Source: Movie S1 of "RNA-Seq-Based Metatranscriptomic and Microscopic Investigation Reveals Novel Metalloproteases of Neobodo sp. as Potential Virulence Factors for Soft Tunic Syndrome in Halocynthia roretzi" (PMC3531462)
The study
The authors study a kinetoplastid flagellate (Neobodo sp., order Neobodonida) associated with the disease, in which the ascidian's outer covering, the tunic, loses elasticity and ruptures. They combine sequencing of transcripts from flagellates released by diseased tunics, electron microscopy of diseased tissue, and protease assays.

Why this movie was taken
It is part of the basic microscopic description of the live flagellate, under what the caption calls exposure to an anoxic environment. Flagellates released from diseased tunic are viewed on an inverted microscope; the image looks like plain transmitted light, and no stain or marker is mentioned. The swimming form is spindle-shaped, about 10–13 µm long, with two flagella. Single panel, with printed labels "Aqueous" (left) and "Air" (right); the caption instead calls the left side oxic and the right side anoxic. There is no printed clock or scale bar, and frame interval, duration and temperature during filming are not stated.

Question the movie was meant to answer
How do the flagellates behave near this boundary, in terms of movement, cell shape and position over time?

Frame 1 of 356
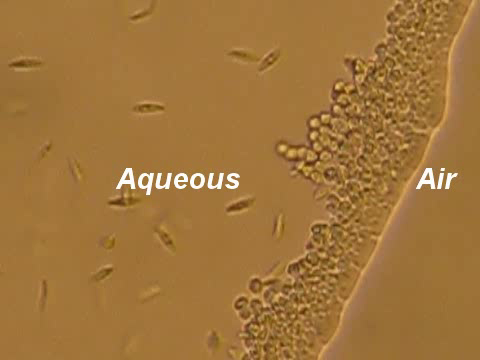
The system is a population of *Neobodo* flagellates freed from diseased ascidian tunic, living beside a water–air boundary. In kinetoplastids generally, a corset of microtubules under the membrane maintains the elongated cell shape, two flagella drive swimming or gliding, and a single large mitochondrion usually supports aerobic metabolism. Oxygen supply could therefore affect both movement and shape, which is what the movie probes.

The population is already split into two states. In the open water, scattered spindle-shaped cells lie at many angles and focal depths, as expected of free swimmers, although one frame cannot show motion and the flagella are not clearly resolved. Along the meniscus, mostly rounded cells form a crowded band many cells deep, with refractile spheres projecting from its water-facing edge. A few elongated cells lie at or near that edge, so the spheres are probably flagellates that have rounded up, but tunic or blood cells from the host cannot be excluded by shape alone.

Cells may have gathered by swimming toward oxygen, by sticking, or by capillary trapping, and drying or salt stress could also round them. The caption calls the air side anoxic, yet ordinary air would supply oxygen; the gas is unspecified, and dense respiring cells could deplete oxygen locally. The frame does not measure it.

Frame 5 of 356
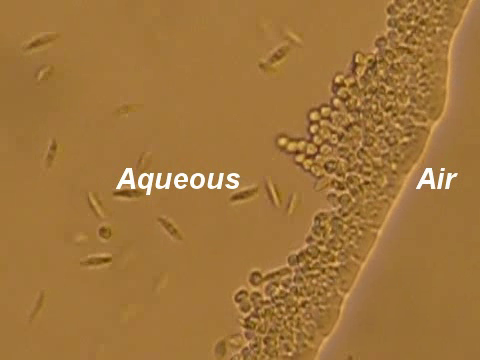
The spindle-shaped flagellates are swimming actively, while the rounded cells in the band stay put. Spindles in the open water move in different directions and over different distances: some barely shift, while one near the band runs about two body lengths along its edge without joining. A slight shared drift may contribute, but it cannot explain the opposed headings, so the flagella, still unresolved, are probably driving them. The spheres hold the same arrangement, with no clear new rounding, as expected of attached or tightly packed cells that have stopped swimming.

The edge may hold cells loosely. A pointed cell on its upper part no longer projects, having left or turned, and a rod beside a lower sphere now shows more of its length, probably by tilting into the focal plane. Passing the band without stopping suggests that proximity alone does not immediately trigger arrest, although one pass cannot test an oxygen response. A compact cell in open water could be rounded or a spindle seen end-on.

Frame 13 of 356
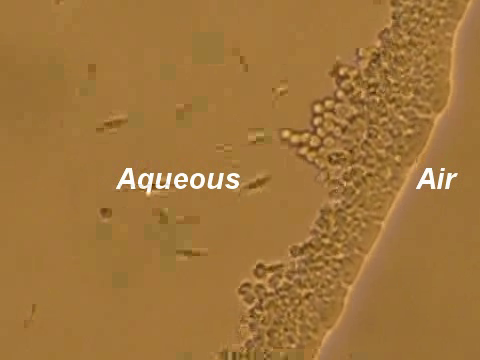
The flagellates continue to differ in motility, and none clearly rounds up. Some spindles change place or leave focus between closely spaced moments. One beside the band creeps slightly nearer while keeping its shape, and another, far out in the water, slides slowly the opposite way to the band's small shift. These unlike paths favour swimming by each cell over one common current. The creeping cells may be gliding along glass or beating weakly, but their flagella remain unresolved.

The band and the meniscus shift together by a little less than a sphere's width, so this is drift of the field or fluid, not migration. The compact open-water cell moves in roughly the same direction but more than twice as far, so field drift alone does not carry it: it may be swimming, or riding local flow around its neighbours. The projecting spheres keep their neighbours, and the rod beside a lower sphere stays put, consistent with attachment. A pointed cell at the edge fades from view, but compression blurs small cells here, so I would not count it as detachment. There is still no clear net gathering toward air.

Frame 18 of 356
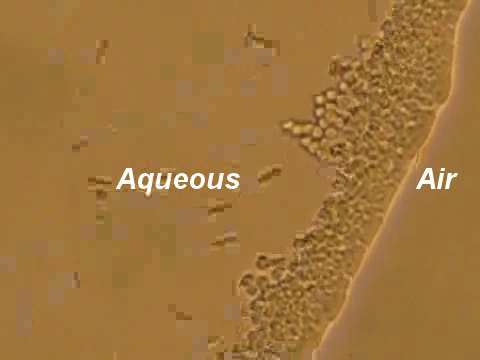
The free flagellates keep swimming without a shared direction, and at least one changes speed along its run. The spindle low in the water advances about a body length toward the band, then nearly stalls short of it, probably because its flagella slow or it touches the glass. The spindle beside the band still creeps closer, even allowing for drift, and another comes in from farther out. Yet two others travel away from the band, so these runs do not show attraction to oxygen. Two spindles near the upper band end close together, but they may overlap at different depths rather than touch.

The rounded cells keep their neighbours, and no approaching spindle clearly joins them or rounds up, which supports a stable, non-swimming state. The compact open-water cell again outruns the band, moving about twice as far: local flow could carry it, but weak swimming is now a serious possibility.

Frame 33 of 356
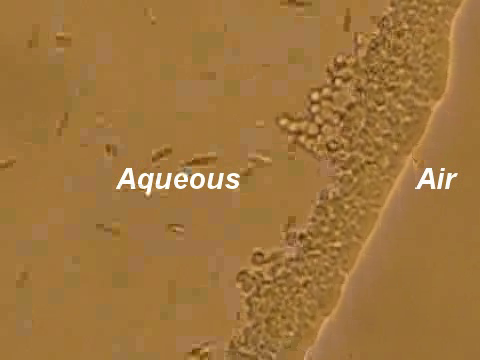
The flagellates keep switching speed and course as they near the band, and approaching it still does not commit them to rounding up. The spindle beside the band creeps closer for most of the interval, then fades; a differently angled spindle now lies slightly farther out, so it either turned back or left focus as another arrived. A second follows it inward and disappears short of the edge, while one far out drifts slowly away and then speeds off. Such changes fit each cell adjusting its flagellar beat or briefly contacting glass, rather than steady attraction to oxygen. Heavy compression here can also erase a faint cell, so I would not lean on any single disappearance.

The compact open-water cell travels about one and a half spindle lengths while the band hardly moves, so it is displaced on its own, by its flagella or by local flow.

The spheres keep their neighbours and shift only with the meniscus, so they are not migrating. The lower sphere and its rod also stay together: they could be one partly rounded flagellate or two overlapping cells. A dark cell now projects from the edge nearby, but its arrival cannot be traced, so recruitment remains unproven.

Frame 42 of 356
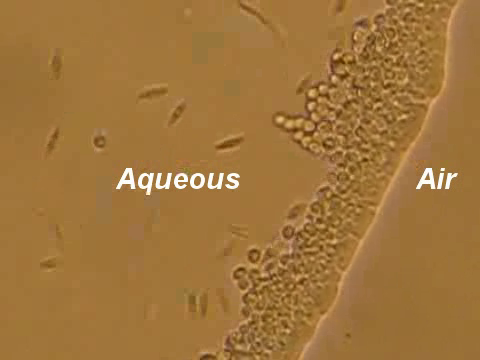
The free flagellates are swimming in at least two modes, slow and steady or fast and erratic, and neither is aimed consistently at the air boundary. Two spindles advance along their own long axes, one about a body length toward the band, the other running alongside it. A third slides the opposite way, and one that has just come into focus heads away from the band. Steady axial travel suggests gliding or weak flagellar beating, whereas the faster cells cross and vanish within a few frames, probably changing depth.

The compact open-water cell now looks like a true sphere: it stays circular while drifting, which an end-on spindle would be unlikely to do. Rounding is therefore not confined to the air edge, although this cell could have detached from the band or come from the host.

Most of the band keeps its neighbours; its clearer rings reflect better image quality. The rod that had rested beside the lower sphere shortens, tilts and is gone by the end, leaving the sphere in place. The two were therefore separate cells, and that contact was temporary. The projecting dark cell noted earlier now resolves as an elongated cell beside a sphere, both staying put, so cells at the edge can be still without being round.

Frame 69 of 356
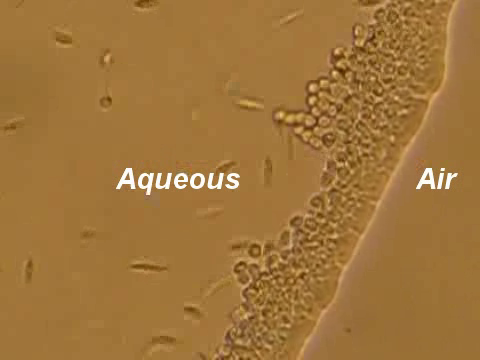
The flagellates can touch rounded cells and leave again, so contact alone does not make them stop or round up. One spindle swims into the projecting row of spheres, overlaps its tip, slides along its flank and is then lost from view, and the row gains no obvious sphere. Others turn in the bay below the row. Far from the band, one spindle creeps and then accelerates downward over several body lengths, while another inches toward the edge.

The free sphere keeps travelling on its own. A spindle comes alongside it and stays close for several frames, and the sphere moves more than a body length while the band barely shifts. After that spindle leaves, the sphere reverses toward the band, and a fine thread seems to join it to a small bright cell, possibly a flagellum tethering or towing it, although an image trace cannot be excluded.

The packed band persists, but its edge is looser than I described: a sphere shifts slightly against its neighbours, and the elongated cell beside it no longer projects. Another rod now lies against the lower sphere, too recently to call it attached.

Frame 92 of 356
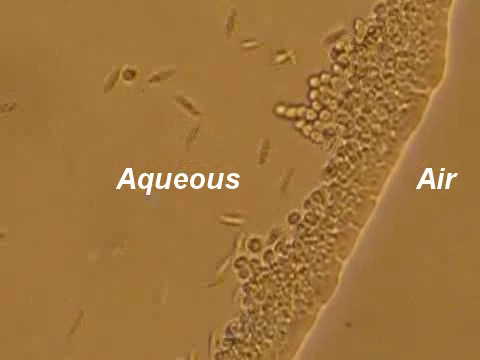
The free sphere is being displaced on its own, by swimming flagellates nearby or by its own weak beating. It first shifts slightly away from the band, then back toward it and upward, ending about one spindle length from where it began while the packed cells hold still. Spindles keep coming alongside it, and one now lies on either side, so their flagellar currents or collisions may be pushing it. However, it also advances for several frames with the nearest spindle clearly separate from it, so contact is not needed. The thread I described is gone within a few frames, so a lasting tether is unlikely.

The spindles still meet the band without visibly joining it. The rod against the lower sphere soon leaves, which argues against attachment, and another cell touches the tip of the projecting row only briefly. In the bay below that row, a spindle slows and then eases outward, still elongated. The projecting row persists and no cell is seen rounding up. Several slender cells now lie beside the lower edge, but a momentary cluster is not evidence of recruitment.

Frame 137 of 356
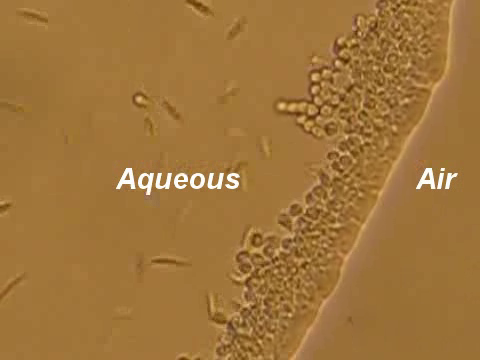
The free sphere darts back and forth in a way that now looks more like swimming than drifting. It slides toward the band, backs away by about a spindle length, returns, then turns up nearly two spindle lengths farther out, moving as much as half a spindle length in one frame. The path is continuous, so one cell can account for it. During most of these reversals no spindle in focus touches it, its neighbours do not share them, and the packed cells barely move. Its outline is then slightly pear-shaped, with one small point. A rounded flagellate still driven by its own flagella fits best, although these are unresolved. Several spindles gather beside it only at the end of the outward run, after which it creeps inward again. Its centre has turned bright, probably from a change of depth.

The band's edge is remodelling locally. Just below the bay, a slender cell projects briefly and is gone, leaving distinct rings where a dark cell lay. Lower down, a tapered cell has lain against a sphere for about the last 35 frames, changing angle but staying, a candidate for recruitment, although no swimmer is seen rounding up. The projecting row holds. Elongated cells linger by the lower edge while other spindles come and go, so there is still no clear net gathering toward air.

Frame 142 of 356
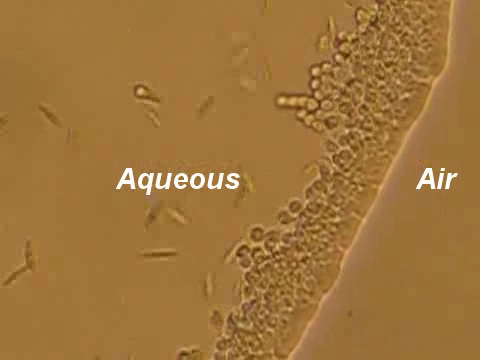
The band's edge now offers the best candidate so far for a flagellate rounding up. The tapered cell beside a lower sphere keeps its pointed, wedge-like outline for the first few moments, then looks compact and nearly circular through to the end, without leaving its neighbour. If this is one cell, its microtubule-supported shape is probably relaxing after it stopped swimming. However, the change spans only a frame or so, and a spindle turning end-on, or sliding off an underlying sphere, would look similar; its flagella are unresolved.

Elongated cells remain free to leave: the spindle beside another lower sphere disappears, and two that touched near the lower edge separate.

The free sphere mostly shifts with the band this time, even as a spindle swims up and overlaps it. Close approach therefore does not by itself displace it, which fits a cell that mainly moves itself and can pause. Other spindles still turn and cross without a shared heading toward air.

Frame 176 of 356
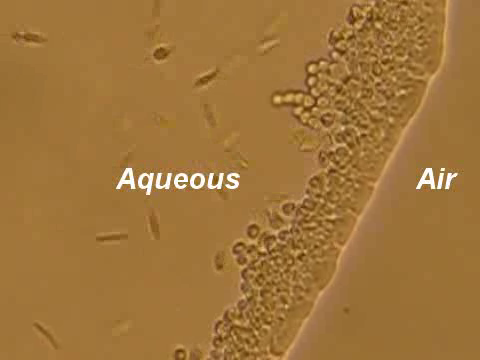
The strongest rounding candidate stays compact for about ten more frames before its shape becomes uncertain, so visible shape at the band's edge remains changeable. The cell beside the lower sphere first looks small and nearly round, then a plump oval in the gap between two spheres. A spindle next swims into it and overlaps it for several frames. Afterwards a pale triangular outline, then a clear wedge, occupies the same gap to the end. The cell may have turned end-on and back, rounded and re-extended, or been replaced by the arriving swimmer. The compact phase is too long for a passing flicker, but it did not become a lasting sphere.

A stubby, oval cell touches the lower edge, then ends up slightly farther out and along the band. If it is one cell throughout, contact is again brief and reversible.

The free sphere shifts about a spindle length away from its earlier position, with swimmers beside it, then moves toward the band while the packed cells barely drift. Collisions could have helped with the first move, yet it again looks slightly pointed, which could be an overlapping spindle or its own tapered end. The projecting row persists, and swimmers still show no shared heading toward air.

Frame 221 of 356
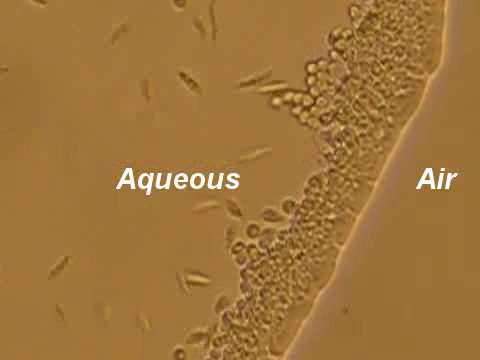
The free sphere now gives its best sign of driving itself. It travels about two spindle lengths along the band while the packed cells hold still, advancing even when no focused swimmer touches it. For part of this run it carries a single small point, and the point leads the way. A rounded flagellate pulled by flagella at one pole would look like this, although the flagella themselves stay unresolved.

Some flagellates at the band's edge look like intermediates between spindle and sphere, and this shape appears reversible. The tapered cell beside the lower sphere stays a wedge, broadens to an oval nearly as wide as the spheres, then ends slender and pointed in the same place. An end-on spindle should look small and round, so I favour a flexible cell deforming, perhaps as its microtubule corset bends. A flattened cell rolling, or one swimmer replacing another, remains possible.

Plump cells also appear outside a neighbouring sphere and, as pale ovals, in the bay below the projecting row; both sets are gone or changed by the end. A pointed cell at the lower edge lasts longer, but none visibly becomes a sphere. The spindles still share no heading toward air.

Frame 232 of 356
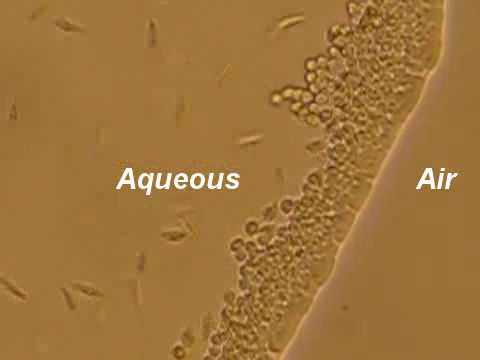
The flagellates near the band are mainly turning, and a plump outline is compatible with active swimming. A spindle just outside the lower edge becomes a dark, tapered oval, then moves out about two body lengths, still broad at the end. This weakens my view of plump cells as intermediates on the way to spheres: they may be flexible swimmers, or flattened cells seen broadside.

In the bay, one spindle eases toward the band, shortens as it probably tilts out of the focal plane, then swings round and heads back out, although another spindle crosses it midway and could have swapped places. Such turning fits steering by the unresolved flagella.

The wedge-shaped cell pivots in place beside its sphere without rounding, as does a cell at the lower edge, suggesting loose attachment. A pointed cell newly projects from the bay's edge. The projecting row keeps its members after spindles brush its tip, but it is not rigid: it was nearly straight around frame 140, and its end sphere now hangs out of line by about half a sphere's width. The free sphere leaves the field, so its motility cannot be followed further.

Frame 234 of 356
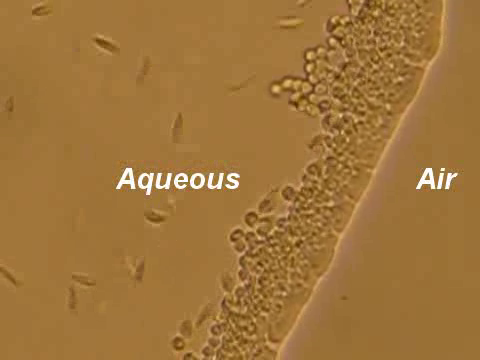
The free flagellates keep swimming independently while the whole preparation slides under the camera. The packed cells, the meniscus and a speck on the air side shift together by about a sphere's width, which favours a field or stage shift over flow of the water, the choice I had left open. Against it, a spindle far from the band runs more than a body length along its own axis toward the air side and two others move down alongside the band, while the plump swimmer eases further outward, still broad. Flagellar propulsion explains such different paths better than any common current, and again they share no heading toward air.

At the edge, one spindle swims in beside a sphere and largely fades from view, probably by tilting or changing depth. The neighbouring wedge-shaped cell now looks broader and slightly farther from that sphere, in keeping with loose attachment. The pointed cell in the bay becomes hooked, which might be bending, but one blurred moment cannot establish that. No cell clearly rounds up.

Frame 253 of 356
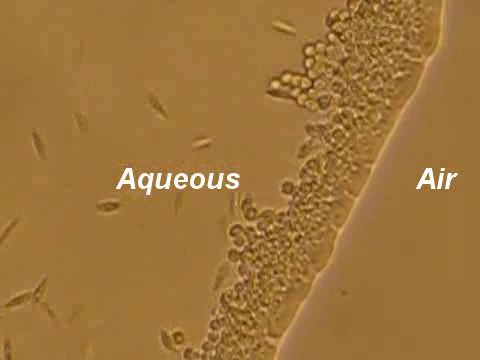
A flagellate at the band's edge now changes its hold from one rounded cell to the next, so its attachment is real but movable. The wedge-shaped cell swings away from the sphere it had kept beside, lies flat across the neighbouring sphere, curves along it, then looks short and upright on its far side. Near the lower edge, a tapered cell moves from above a sphere to its water-facing side, keeping its shape. Such cells probably hold on weakly, perhaps by a flagellum or the cell's front end, and slide or re-grip, though that is unresolved. A spindle passes close as the first becomes compact, so tilt, overlap or a swap could explain that look; I would not call it rounding.

In open water, one spindle swims steadily toward the band for about six body lengths, turning little, and ends alongside the tip of the projecting row. This is the clearest directed approach yet. However, another spindle nears the band, then ends farther out, and the plump swimmer keeps moving away, so attraction to air remains unsupported. In the bay, the hooked shape does not last, and elongated cells keep shifting.

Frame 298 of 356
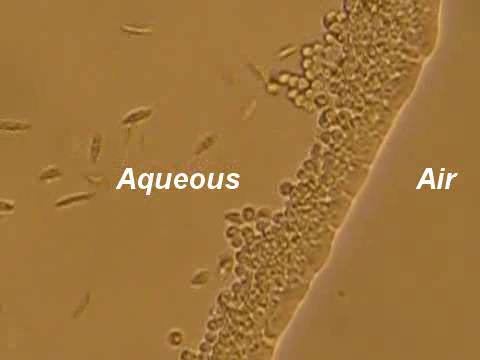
Flagellates at the band's edge now separate into those that let go and those that stay and become compact. The six-body-length swimmer soon leaves the tip of the projecting row, and the tapered cell at the lower sphere also departs, leaving that sphere still and alone, so neither approach nor swivelling commits a cell to joining. The wedge-shaped cell stays, swinging slowly from upright to flat, still pointed, and ends lying in the gap between two spheres.

Between these, elongated and plump cells crowd the edge. One that is already plump and tapered lets go and hovers about a body length out in the water, turning repeatedly, while a compact, nearly round cell remains by the spheres for the last few views. In the bay, elongated outlines likewise give way to rounded ones. The cells that stay are the most persistent rounding candidates yet, perhaps reshaping their microtubule corset after stopping, but departures exposing spheres behind, or tilting, could look the same. Swimmers in open water still head in different directions, so gathering toward air remains unsupported.

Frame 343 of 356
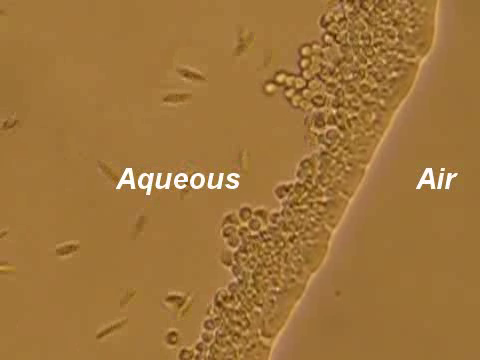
The plump cell completes a visit to the band: it comes back, rests against the edge, and swims off again without becoming a sphere. It meets the compact cell in the first few frames, and two pale ovals then lie side by side against the spheres for about 20 frames. As a spindle brushes past, the outer oval peels away, looks almost circular for a moment, turns tapered again and ends nearly two body lengths out, while the other oval stays. The two overlap at first, so which cell left is uncertain, but resting as an oval at the edge is clearly reversible. It also means a round outline can be a passing view of a broad, flattened swimmer.

The wedge-shaped cell loses its flat, pointed outline over the first part of the interval, then keeps a broad dome through the last several views, longer than its earlier compact phases. Its microtubule corset may be bending or relaxing after it stopped swimming. However, it sits tucked in the gap between two spheres, so part of it may simply be hidden, or it may be a flattened cell seen from another side. In the bay, dark projections still come and go.

One spindle overlaps the tip of the projecting row and is soon gone, leaving the row intact. Two others cross in the bay without staying together. Swimmers still show no shared heading toward air.

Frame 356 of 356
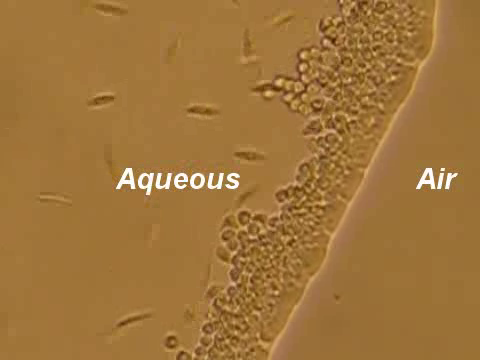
The flagellates end the movie as they began, as independent swimmers beside a mostly stationary mass of rounded cells. One spindle crosses the bay toward the band over more than two body lengths, while another there turns slightly and almost stalls. A third, farther down, creeps inward less than a body length, so flagellar drive still differs from cell to cell. The plump swimmer, or one like it, drops back to the lower edge and is touching it by the last frames, so its visits are repeated rather than final.

A spindle arrives at the tip of the projecting row without measurably moving the end sphere. That sphere has instead swung slowly over the whole movie: it began slightly to one side of its neighbour and now hangs well over to the other, by about one and a half sphere widths, while the rest of the row keeps its order. The spheres therefore seem to adhere through flexible contacts. Below the row, a pointed cell replaces a rounded outline, from reshaping, tilting or arrival. The wedge-shaped cell remains a broad dome, not a sphere, so its rounding stays incomplete at best.

Contact and lingering are visible, but no clear spindle-to-sphere conversion or net gathering toward air. How the band formed, and whether oxygen, drying or trapping contributed, remains open.

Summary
*Neobodo* flagellates from diseased tunic share this preparation with a dense band of mostly rounded, non-swimming cells beside the meniscus. Both states are present at frame 1, so the movie shows their coexistence, not the band's formation. In kinetoplastids generally, a microtubule corset maintains cell shape and flagella drive movement; neither is resolved here.

Throughout frames 1–356, spindle-shaped cells swim on independent courses, creeping, speeding up, turning and changing depth. The packed cells largely keep their neighbours and shift with the field. Swimmers touch the band and often leave (frames 69, 92, 298). One makes a six-body-length approach by frame 253, then departs by 298. A tapered cell lies beside an edge sphere from about frame 101, looks compact at about 140–152, crosses to the next sphere by 253 and is dome-like by 343, without a clear conversion to a sphere; overlaps with other swimmers leave its identity less than certain. A plump swimmer rests at the edge and leaves again (frames 299–343). A free sphere travels through open water until leaving view by frame 232. No real-time interval is stated, so speeds are unknown.

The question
The movie answers partly. Spindles in open water swim without a shared heading, while rounded cells near the boundary stay nearly still (frames 1, 142, 234, 356). Position, motility and shape are therefore strongly associated, but imperfectly: one sphere is free and mobile, and elongated cells linger at the edge. Over time there is contact, re-gripping and departure (69–356), but no clear net gathering or unambiguous rounding. The movie cannot show that anoxia causes rounding: the sides are called oxic and anoxic, yet the label reads "Air", and oxygen is unmeasured. Drying, salt, trapping or host-cell identity remain alternatives. So does attachment itself: in the related trypanosomatid *Crithidia*, sustained adhesion near the flagellar base is followed by flagellar shortening, over up to about two hours, and cell rounding (PMC11520290). Rounding that slow might not be visible here.

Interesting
1. The free sphere probably keeps flagellar drive. It zigzags by one to two spindle lengths, mostly untouched by any focused swimmer (frames 104–121), and later glides with a single small point leading (181–193). Movement is certain, self-propulsion likely but unproven, since unseen swimmers could push it. High-speed phase contrast and tracer beads could separate these; a *Neobodo*-specific probe would establish identity.

2. Contacts at the edge are adhesive but flexible. Edge cells pivot, change outline and move from one sphere to the next (frames 221–343), and the end sphere of the projecting row swings gradually by about one and a half sphere widths around its neighbour (1–356). Confidence is high for the swing, moderate for the re-gripping, low for true deformation, since tilting looks similar. Three-dimensional imaging with membrane and tubulin labels would test these.

3. Crowded cells stop short of the meniscus, leaving a smoother, cell-poor strip (frames 1, 142, 356). They may avoid extreme conditions there, or thinning fluid may exclude or flatten them. The strip is fairly clear, its cause a guess. Oxygen sensing, sealed chambers with air or nitrogen, humidity control and inert beads could distinguish these.

